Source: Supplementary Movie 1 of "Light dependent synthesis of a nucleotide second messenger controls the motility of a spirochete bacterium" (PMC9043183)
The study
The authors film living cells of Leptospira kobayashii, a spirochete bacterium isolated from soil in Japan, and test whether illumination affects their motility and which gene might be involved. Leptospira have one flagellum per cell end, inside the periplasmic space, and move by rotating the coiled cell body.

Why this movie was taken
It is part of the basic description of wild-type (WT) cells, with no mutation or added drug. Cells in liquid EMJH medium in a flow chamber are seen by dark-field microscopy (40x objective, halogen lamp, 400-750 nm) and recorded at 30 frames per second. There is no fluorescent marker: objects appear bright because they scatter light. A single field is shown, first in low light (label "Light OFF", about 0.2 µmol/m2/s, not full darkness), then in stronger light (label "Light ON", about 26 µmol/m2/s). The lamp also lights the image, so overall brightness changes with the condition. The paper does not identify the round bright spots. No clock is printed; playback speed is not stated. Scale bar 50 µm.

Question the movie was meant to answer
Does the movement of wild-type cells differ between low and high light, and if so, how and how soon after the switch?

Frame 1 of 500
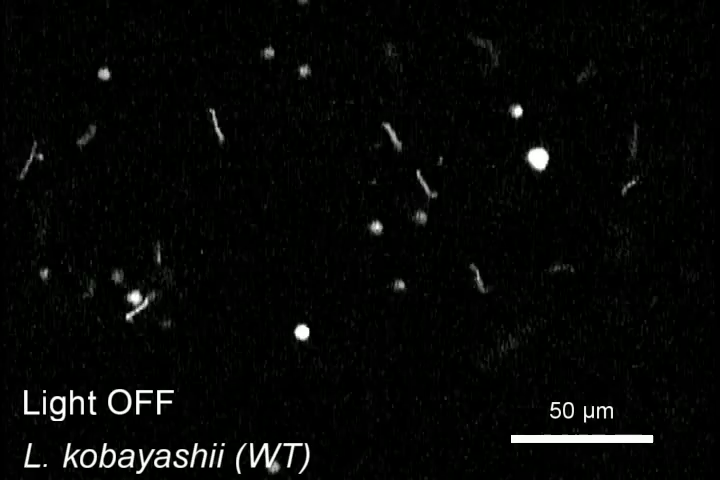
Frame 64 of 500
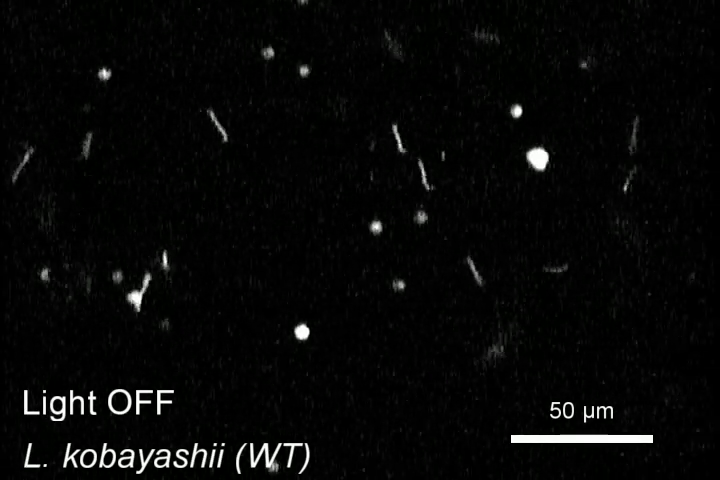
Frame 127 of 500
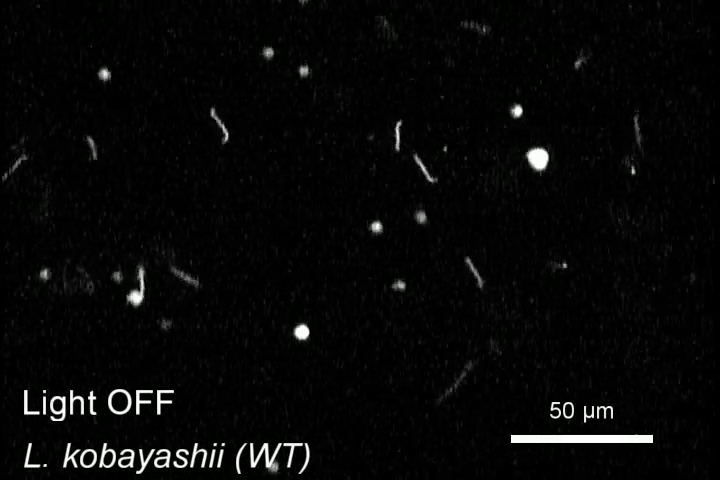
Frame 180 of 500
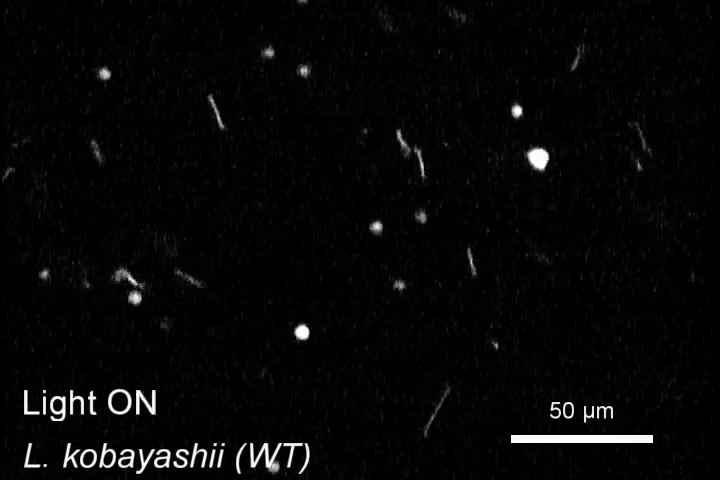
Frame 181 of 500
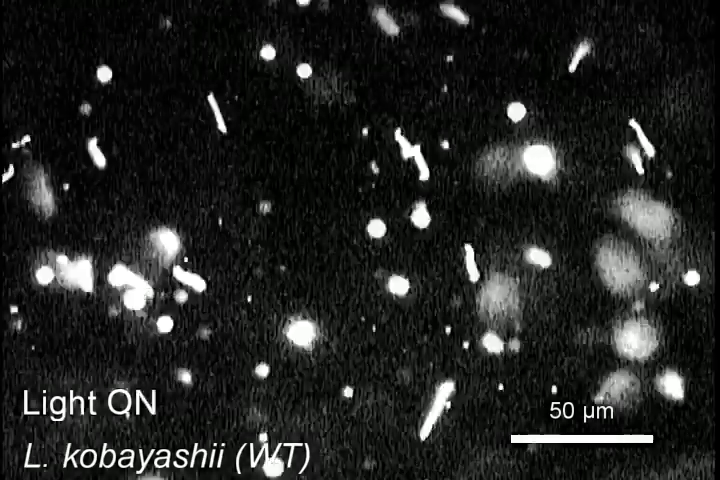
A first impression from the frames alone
The preferred turning sense may flip with light: largest low-light turns look anticlockwise, turns in strong light clockwise. Seen: in low light the cell at the left round spot swings anticlockwise by roughly 100°, the small upper-left rod by about 70°, and the long rod by about 20° while swimming. The right-edge pair also appears to turn anticlockwise. After the switch the long rod and the small upper-left rod turn clockwise, as do most fast turners. Established: at low Reynolds number, reversing all motors near a wall would reverse both travel and turning. Inference: the long rod changes sign in both, which is what a net motor reversal predicts. The notes report only the clockwise bias in strong light. Weak points are the few cells, the slow low-light turns (some could be thermal), and a few rods that turned slightly clockwise or wavered in low light.

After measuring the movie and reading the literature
Light does not clearly flip turning sense
In one film of soil spirochetes, bright light brings mostly clockwise turning (18 of 24 merged tracks), but in dim light cells turn slowly both ways (10 of 15 anticlockwise), and only 3 of 7 cells followed through the switch changed from anticlockwise to clockwise.

Question. Leptospira kobayashii mostly rotates in place in dim light and swims when light rises. The first reader proposed that in-plane turning also flips, from anticlockwise to clockwise, and that this could mean a net motor reversal.

Limits first. There is one field with one switch. Body roll, end shape and distance from glass cannot be seen, so no mechanism was tested. A test that could have supported wall drag, stronger clockwise turning in focused cells, was not significant (p = 0.10 to 0.26).

What is there. All four named dim-light cells that I could measure turn anticlockwise: the small upper-left rod +63 degrees, the spot cell about +100, the upper right-edge rod +29 and the long rod +14. After the switch 18 of 24 merged tracks turn clockwise (p = 0.02), the fastest by 370-800 degrees.

What is not shown. Over the whole dim field 10 of 15 cells turn anticlockwise, mean +3.3 degrees/s, p = 0.06 to 0.30; without the four fastest anticlockwise cells the mean is +0.2. Of seven cells followed across the switch, three changed from anticlockwise to clockwise, three were clockwise throughout and one changed the other way. The mutant, in strong light but not swimming, has a weak anticlockwise mean that depends on threshold.

Evidence the other way. Dim turning is more than thermal (p = 0.0002), and all four tracks beyond two thermal standard deviations are anticlockwise, as is the spot cell. A weak anticlockwise tendency in dim light therefore remains possible.

Interpretation. The long rod reverses travel and turning, but it is one cell. The proposed rule is doubtful here: Leptospira reverses by exchanging spiral and hook ends, and by symmetry a complete exchange should keep turning sense near a wall. Circles report motor direction in Helicobacter because its flagella sit at one pole. The simplest account is that light starts persistent motion that veers clockwise in this field, while dim-light cells wander slowly both ways. Wall drag is a plausible but untested cause.

Literature. The source paper plots displacement, velocity, MSD slope and reversal rate. Its Fig 1a shows curved paths of both senses without comment. My searches of titles and abstracts found no signed turning in Leptospira.

Verdict. The named turns are confirmed; the population flip is not shown and the motor-reversal reading is unsupported. What remains is a bright-light clockwise bias in one field, already in the reader's notes.

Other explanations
1. Net reversal of both motors by light. For: the long rod reverses travel and turning; the small rod flips turning. Against: 4 of 7 linked cells do not flip anticlockwise to clockwise, and shape exchange predicts unchanged turning. Roll never seen. About 0.05.

2. Dim-light cells hold a symmetric hook-hook or spiral-spiral form whose ends roll opposite ways and yaw the cell anticlockwise; light gives the asymmetric form. For: the paper calls dim light rotation mode; all four tracks beyond 2 thermal SD are anticlockwise; mutant mean slightly anticlockwise at one threshold; first- and second-half rates correlate weakly (rho 0.53, p = 0.10). Against: 5 of 15 turn clockwise, the field bias is not significant, end shape unresolved. About 0.15.

3. Contact or tilt makes the large dim-light turns. For: the spot cell stays at the particle; the long rod comes into focus until about frame 137. Against: the small upper-left rod has no particle visibly attached. It can explain single cells; about 0.1 as the whole account.

4. Saturation or tracking artefact: turns of 370-800 deg cannot come from thicker-looking rods. Rejected for the clockwise bias, though joining of fragments is uncertain.

5. Image mirroring would exchange the names of both senses, not create a flip.

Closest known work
- PMC7834020 (nearest in method; opened in passages; Helicobacter pylori): circle direction near glass used to read flagellar rotation, clockwise for pusher, anticlockwise for puller (n = 116 cells for speeds). Same logic; differs in external flagella at one pole, whose reversal does flip the circle, and no light.
- PMC9043183 (source, opened): same movie; translation only, no signed turning.
- PMC8837006 (opened in passages; Leptospira review): spiral-hook cells swim, symmetric forms rotate in place; no signed in-plane turning in those passages.
- PMC7419657 (opened in passages; Leptospira crawling): no turning bias found there.
- PMC4438609 (not opened, abstract; E. coli): wall properties set circle direction and curvature.
- PMC13079933 (not opened, abstract; Vibrio cholerae): light raises cAMP and speed.
Left as new: no established flip. A clockwise bias in 18 of 24 bright-light tracks of one field was not found in print for Leptospira, but it was already in the first reader's notes.

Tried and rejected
- Stronger clockwise turning in focus: dropped as evidence of a wall effect after merging tracks and comparing groups directly (p = 0.10 to 0.26).
- Dim light as purely thermal: rejected (p = 0.0002).
- Track independence: 25 tracks overstated the sample; automatic joining gives 24 tracks of at least 25 frames, 18 clockwise. Some joins, made where cells meet, may be wrong.
- Repeated frames: none below the threshold; frames 182-192 saturated and excluded.
- First spot-cell fit used a wrong centre; replaced by a template fit, statistics redone. Track 24, a merge of cell and spot, was dropped.
- Flips of turning with travel reversal within strong light: too few clear reversals to test.
- Positive control: the method detects the strong-light clockwise bias.

